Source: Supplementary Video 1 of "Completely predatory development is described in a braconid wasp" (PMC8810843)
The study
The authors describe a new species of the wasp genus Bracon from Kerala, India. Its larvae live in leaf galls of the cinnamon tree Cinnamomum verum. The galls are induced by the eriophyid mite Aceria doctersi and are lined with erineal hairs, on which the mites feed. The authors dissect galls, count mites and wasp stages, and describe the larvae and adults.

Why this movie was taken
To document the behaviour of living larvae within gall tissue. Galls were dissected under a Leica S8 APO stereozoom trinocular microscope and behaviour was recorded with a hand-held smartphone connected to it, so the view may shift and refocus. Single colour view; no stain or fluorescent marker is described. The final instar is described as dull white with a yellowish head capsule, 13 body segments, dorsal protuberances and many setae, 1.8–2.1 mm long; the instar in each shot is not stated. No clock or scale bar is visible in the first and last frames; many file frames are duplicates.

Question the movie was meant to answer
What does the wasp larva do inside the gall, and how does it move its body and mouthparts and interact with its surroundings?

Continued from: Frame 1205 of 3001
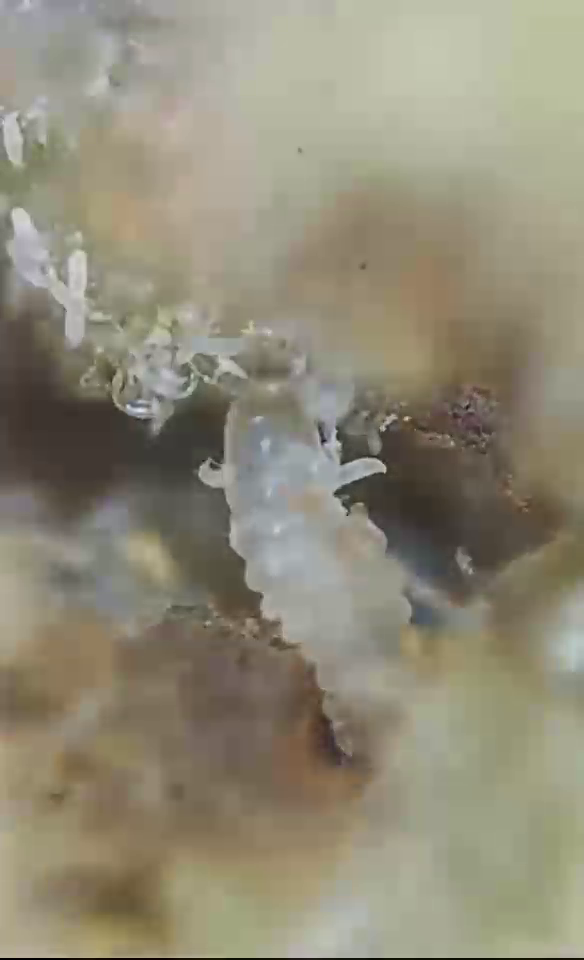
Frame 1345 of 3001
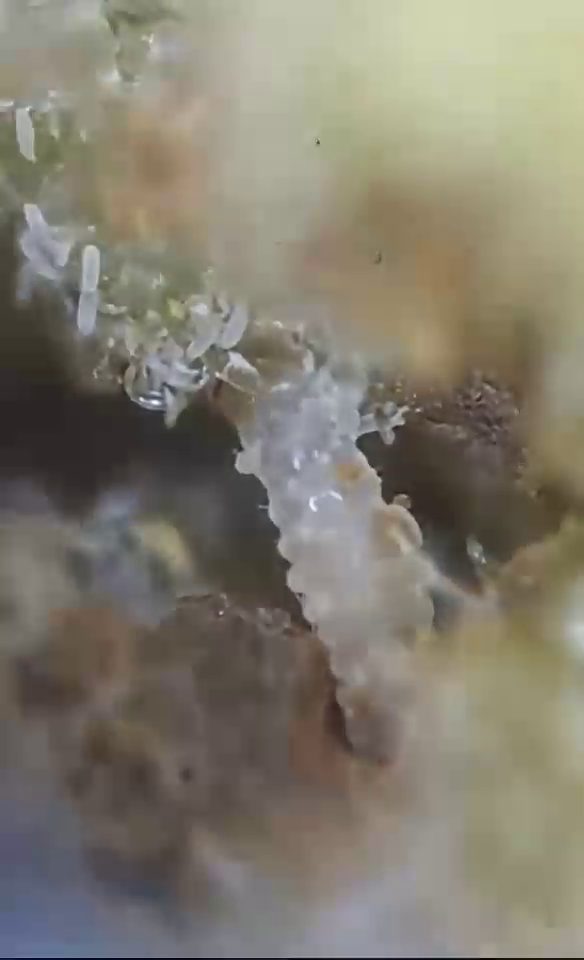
The larva brings its mouthparts against a whole mite-sized body, then draws its head out of the wall. At first the amber head capsule works among the hairs, with its brown mouthparts ahead of it. Near frame 1267 a smooth, slender, blunt body lies across the front of the head. From about frame 1285 the paired reddish-brown mouthparts, now turned to one side, meet the base of an upright pale body, and they stay on it while the reflections on the capsule shift. This would suit gripping a mite by one end. The body is not seen to shrink, and a similar one still stands nearby afterwards, so it may have been released.

By about frame 1335 the head pulls back and bends aside, and its brown tip emerges below a glassy hair, outside the space it had occupied. The front segments bunch into a lobed collar behind it. Longitudinal muscles probably shorten them while displaced haemolymph swells their soft cuticle, and mites lying on them add to the lobes.

The hooked mite on one flank now looks like a rounded knob, either curled up or seen end-on, while a glassy, forked hair lies behind the tip of the opposite one. The larva turns toward neither. Handling of a mite is likely here, but eating is not shown.

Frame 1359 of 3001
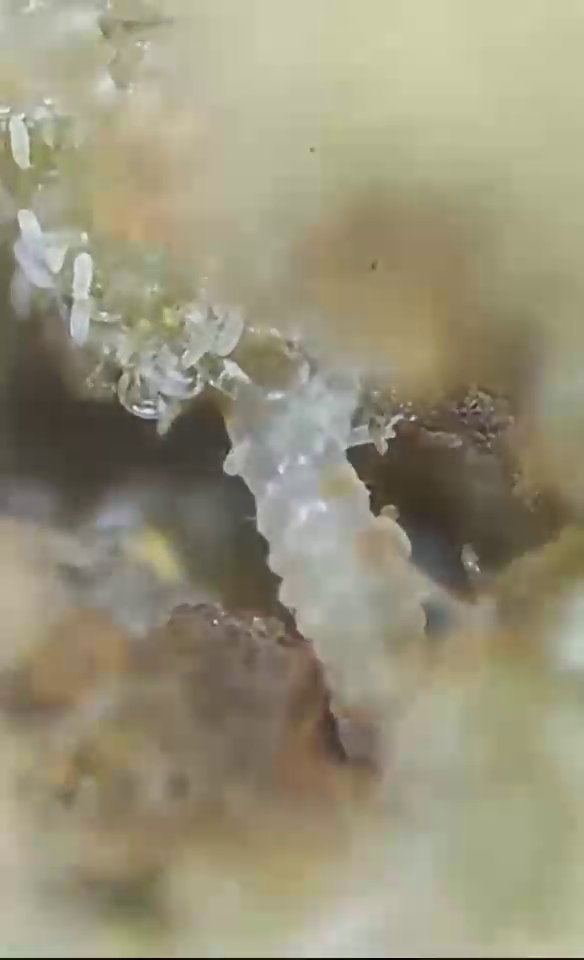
The larva keeps its head bent aside from the wall and its front end shortened. At first the brown-tipped head capsule projects from beneath a glassy hair into the open cavity, then its tip is lost from view, probably because it turns under the body, although softer focus hides detail. The rounded olive-brown area that remains beyond the hair is the gall space the head had been working in, so it does not report the head's position. The hind segments stay wedged, and no contraction wave runs along the trunk.

The collar behind the head looks a little smoother and less sharply lobed, as it would if longitudinal muscles were easing, but focus and exposure shift at the same time. The neighbouring probable mites keep their arrangement, and none is visibly seized. On the larva's flanks, the rounded knob and the outstretched body also stay attached without clear bending. The larva appears to be between bouts of handling, which could be a pause, a turn toward another target or a reaction to exposure.

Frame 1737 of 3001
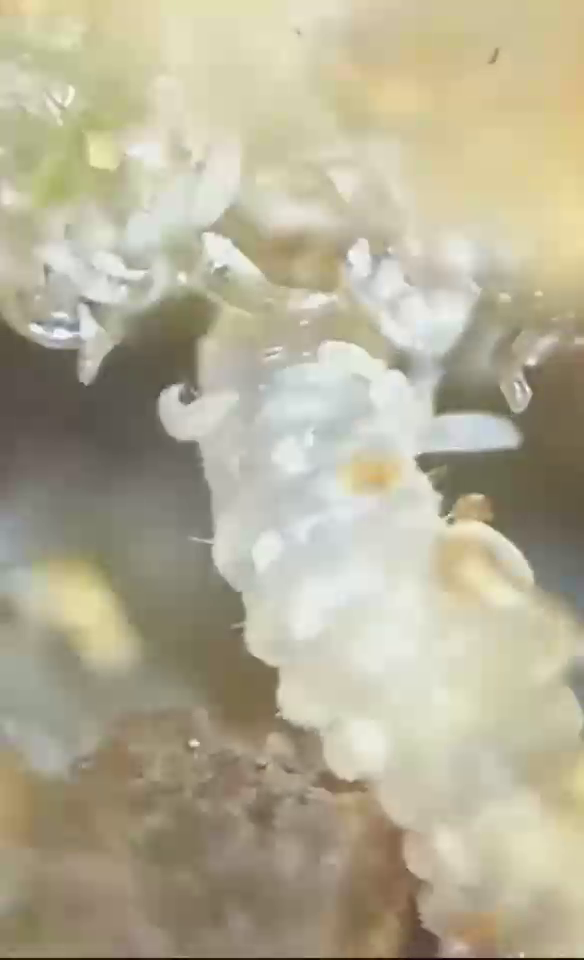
The larva holds its front end shortened and crowded against the wall for nearly all of this interval, then pushes its head out again. Until about frame 1729 the pale collar is bunched and only an orange-brown rim of the head shows at its edge, with reddish marks appearing at times in the gall space beyond, so the head is probably bent under or into the wall. Within a few frames, by about 1735, a broad, yellowish, translucent dome rises out of the collar. Its colour and smooth surface identify it as the head capsule. Haemolymph pressure probably drives it out as the retracting muscles relax. The trunk holds its line without a contraction wave, and the apparent growth of the larva is only increased magnification.

The closer view resolves several elongate, blunt pale bodies lying side by side across the front segments, so mites on the cuticle, rather than folds alone, make up much of the lobed collar, though larval protuberances may contribute. The mite on one flank goes from a knob to a clear hook, with fine projections at its free end, so it was probably curled up. The opposite one has a smooth, blunt end. Mites flank the head closely, but no seizure or emptying is visible.

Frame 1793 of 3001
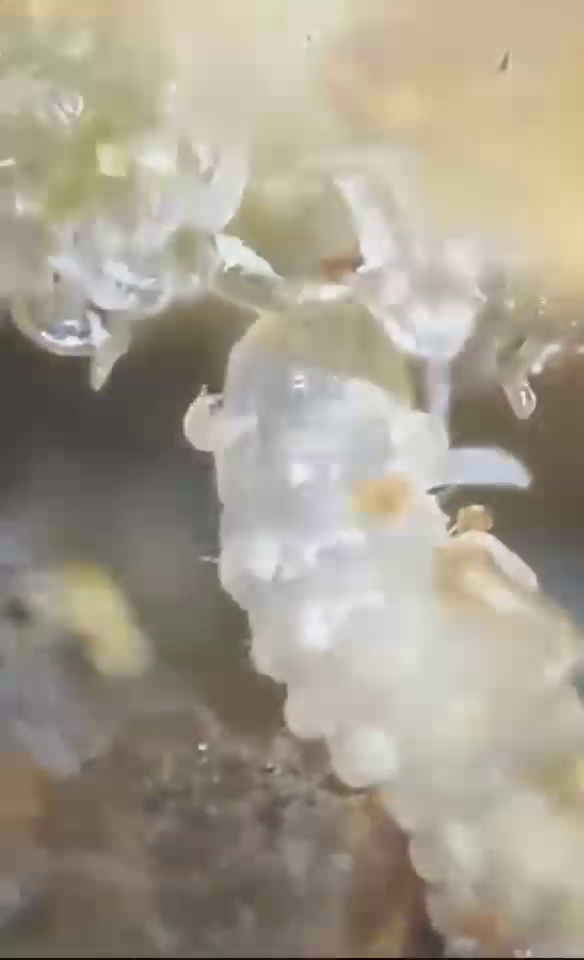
The larva turns its mouthparts onto a tall, smooth pale body in the neighbouring cluster and stays on it while the trunk stays braced. The brown mouthparts are first central and blurred. By about frame 1765 they point sideways as a dark reddish-brown tip that touches the flank of this body near its base, and they keep that contact to the end of the interval. Uneven contraction of neck muscles probably swings the mouthparts aside, while haemolymph pressure holds the head out. The body is opaque, smooth and mite-sized, unlike the glassy hairs beside it, so the likeliest reading is a mite being gripped. No collapse of the body or separate mandible movement is resolved yet.

The yellowish, translucent dome behind the mouthparts matches the described yellowish head capsule, and paired reflections on it show a smooth, hard surface. The greyer sleeve and pale lobes behind it are the soft front segments and the bodies lying on them.

The hooked mite on one flank curls into a tighter knob while the opposite one stays outstretched, consistent with its own bending.

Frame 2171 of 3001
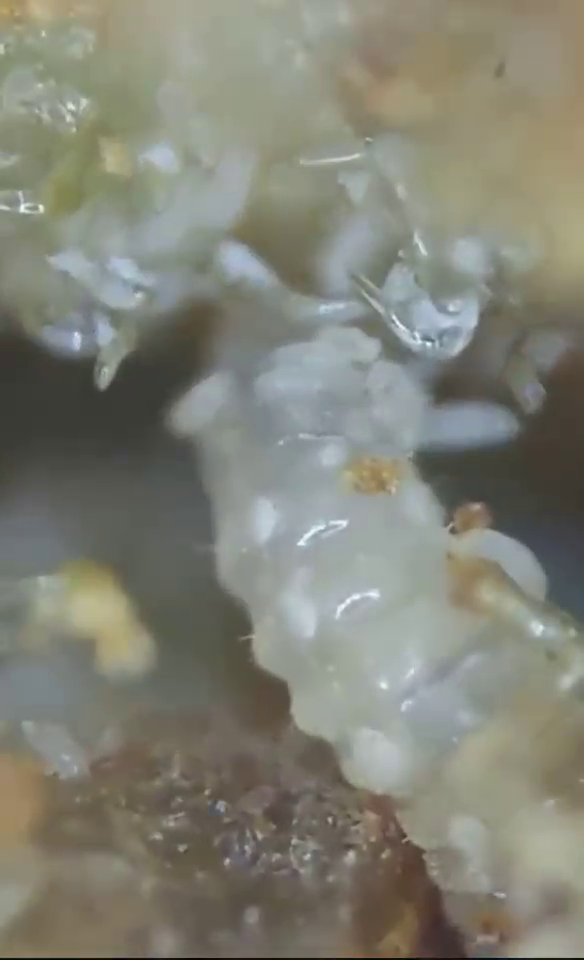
The larva crushes the pale body it has hold of and works the remains at its mouthparts. The body is tall and smooth until about frame 1825. Over the next 25 to 35 frames, with the reddish-brown mouthparts against it, it loses its outline and becomes a crumpled white mass, which is turned and reshaped at the mouthparts for well over a hundred frames. The dark points change from a wedge to an open hook or loop as the mass collapses, which fits mandibles closing on it. Contact holds through the collapse, so this is strong evidence for feeding on a soft, mite-sized body, although swallowing is not resolved. Near frame 2005 another upright, smooth body stands out beside the fragment. White material then moves with the blurred head deeper in the wall before both are lost to view, so a second capture is possible but not shown.

The yellowish head capsule stays extended until about frame 2000. It then turns into the wall and withdraws, leaving the pale, mite-bearing collar almost against the hairs, and the orange-specked trunk shifts slightly forward. Retractor and longitudinal muscles probably draw the capsule in while displaced haemolymph fills the segments behind.

The curled mite on the flank straightens, while the opposite one bends slightly and straightens; both stay attached.

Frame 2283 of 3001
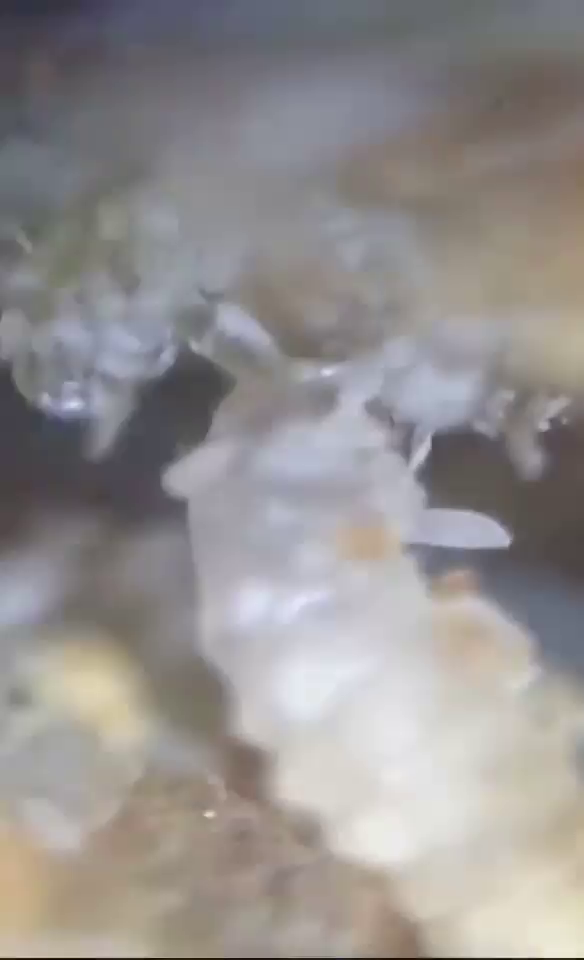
The larva first holds its shortened front end at the mite-bearing wall, then appears to push in slightly and ease back, with its hind segments still wedged. The pale lobes behind the head crowd against the wall; the flank carrying the outstretched mite then slips backward, opening a gap bridged by a thin glassy strand. The orange-specked trunk shifts much less, so this is probably uneven contraction and relaxation of front-segment muscles as the head works in place, although refocusing limits how exactly it can be read. The head capsule and mouthparts stay hidden, and no mite is seen seized.

A sharper view of the collar shows several slender, blunt bodies lying side by side across it, which supports mites resting on the cuticle rather than buckled folds. In the cluster beside the head, glassy, pointed hairs come into focus, clearly different from opaque white bodies. The white-tipped glassy hair on the other side of the head has kept its place throughout, apart from the crumpled mass the larva was working, so that mass is not explained by this hair. The outstretched mite remains attached without clear bending.

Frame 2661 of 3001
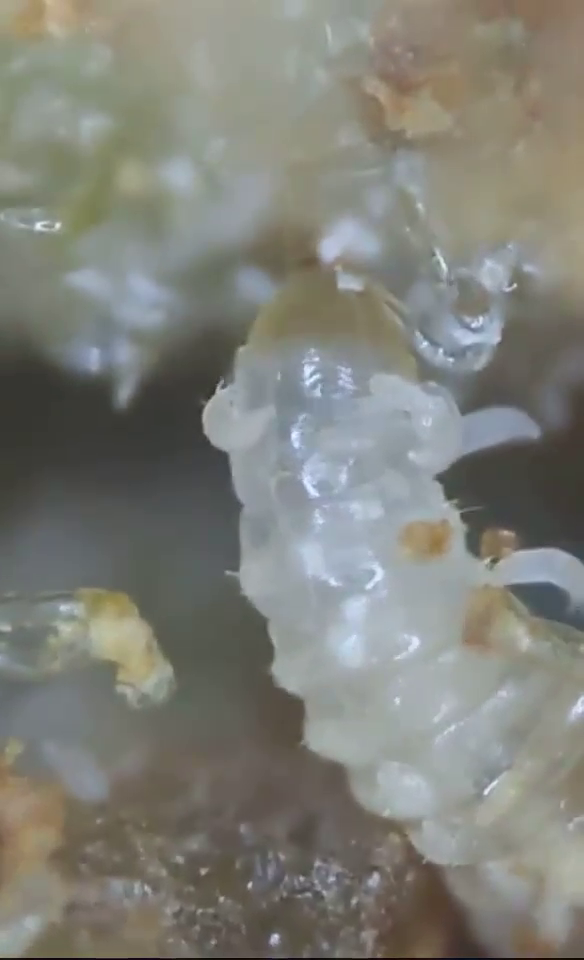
The larva draws its head out of the wall, grips a white body in the neighbouring cluster, pulls it free and carries it across the cavity while the trunk stays braced. The yellowish head capsule, with a sharp rear margin, emerges from the collar. Near frame 2389 its dark reddish-brown mouthparts close on a rounded white body at the cluster. Until about frame 2461 they work there, with dark points on both sides of the white material and a small lobe changing shape between them. By about frame 2491 the head rears clear with a compact white lump at its tip, and the lump follows it as it swings to one side and back. Haemolymph pressure probably pushes the capsule out, and neck muscles then swing it.

Paired mouthparts holding a lump taken from the cluster show gripping and removal, not just contact with the wall. The soft, opaque lump is most likely one or more mites, already crumpled, although hair or plant tissue could be mixed in. Swallowing is not resolved. A smaller white crumb has also stuck to the capsule behind the mouthparts and travels with it.

One flank mite stays curled into a C, while the outstretched one bends more. The larva ignores both, so it is not taking the riders on its cuticle here.

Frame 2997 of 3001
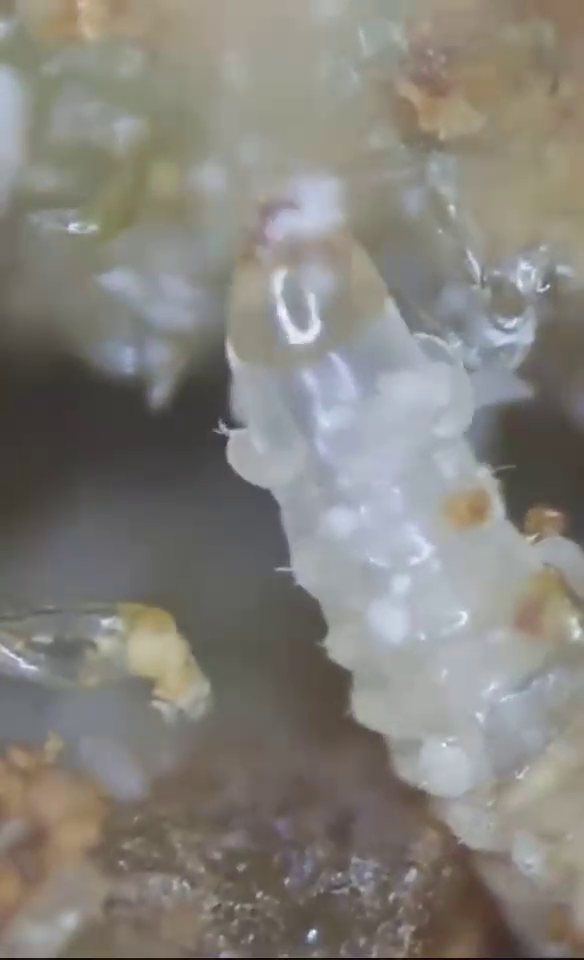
The larva keeps hold of the lumpy white piece it took from the cluster while it pushes its head forward, turns it from side to side, bends it far over and extends it again. The piece stays at the reddish-brown mouthparts through all these turns and changes repeatedly, from a lobed mass near frame 2719 to a narrow, spread band near 2850 and a more compact lump at the end. A sticky crumb would keep its form as well as its place, so this strengthens the case for gripping and working food. Haemolymph pressure probably drives each extension, with neck muscles turning the capsule, while the trunk stays braced. At full reach a smooth, pale neck region is exposed behind the sharp edge of the capsule. The smaller pale crumb also travels with the capsule, away from the mouthparts and with much less change.

The mass is probably one or more crushed mites, which would suit predation in this mite-rich wall. Single mandible strokes, swallowing and clear shrinkage are not resolved, and viewing angle contributes to its changes of shape.

The probable mites on the larva remain attached; one farther back lifts and then curls. The larva still ignores them, perhaps because its mouthparts cannot easily reach its own flanks.

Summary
The movie shows a legless Bracon larva foraging within the mites' food patch, a gall cavity lined with erineal hairs and holding many slender pale bodies, very probably eriophyid mites. The larva works as a hydraulic probe: its hind segments stay wedged in browned gall tissue while body-wall muscles, presumably acting on pressurised haemolymph, bend, shorten and extend its front and move its yellowish head capsule in and out of a soft collar. It never visibly crawls.

No clock is shown, so times are frame numbers. From 1 to about 29 the larva held an arch across the cavity, and by 218–386 it was sweeping its head. Around 571–679 it pulled a pale, tapered body off the opposite wall and reduced it to a small wedge at its mouthparts. It left this at the wall near 757 and probed higher (764–904). After a cut by 911, it worked its head in a mite-bearing wall: a white lump lay within the brown mouth frame (1099–1171), a tall, smooth body gripped from 1765 was crumpled by about 1860, and a white lump was pulled from a cluster (2389–2497) and still held at 2997. Slender bodies on its flanks bent independently and drew no visible response.

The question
The movie answers it largely. Body movement is clear: an anchored larva searches by rearing, swinging and telescoping its front and head. Interaction with its surroundings is also clear, since it goes repeatedly to patches rich in probable mites. The mouthparts grip: bodies are held, detached from the wall and crushed at paired reddish-brown mouthparts (571–679, 1765–1999, 2389–2997). Together these episodes strongly support predation on mites. Not resolved are single mandible strokes, swallowing, and proof that each body is a mite; in the final lump some hair or plant tissue is not excluded. The exposed gall may also alter behaviour.

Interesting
Slender bodies ride on the larva, attached by one end and bending by themselves (600–901, 1093–1291, 1651–1795). They could be mites standing on their tail lobes, a posture known in other eriophyids and linked to dispersal [PMC5478656], which happen to be out of the mouthparts' reach. I am confident most are mites, since one bears fine projections at its free end, but whether riding protects them is a guess. Marked mites on and off larvae would test survival.

The head capsule withdraws into a soft collar and re-emerges (1729–1735, 2005–2395). This could let the larva reach prey between dense hairs without moving its anchor. In a related gall-living Bracon, eversible dorsal tubercles help hold the larva in position while feeding [PMC4927123]; the protuberances here may do the same. High-speed side views in intact and shaved galls would test it.

The larva works prey for a long time and leaves at least one remnant (757–883). It may mainly drain soft contents and discard cuticle, but it could also chew and swallow pieces. I am unsure. Recovering remnants, and testing larval gut contents for Aceria cuticle and DNA, would separate these.

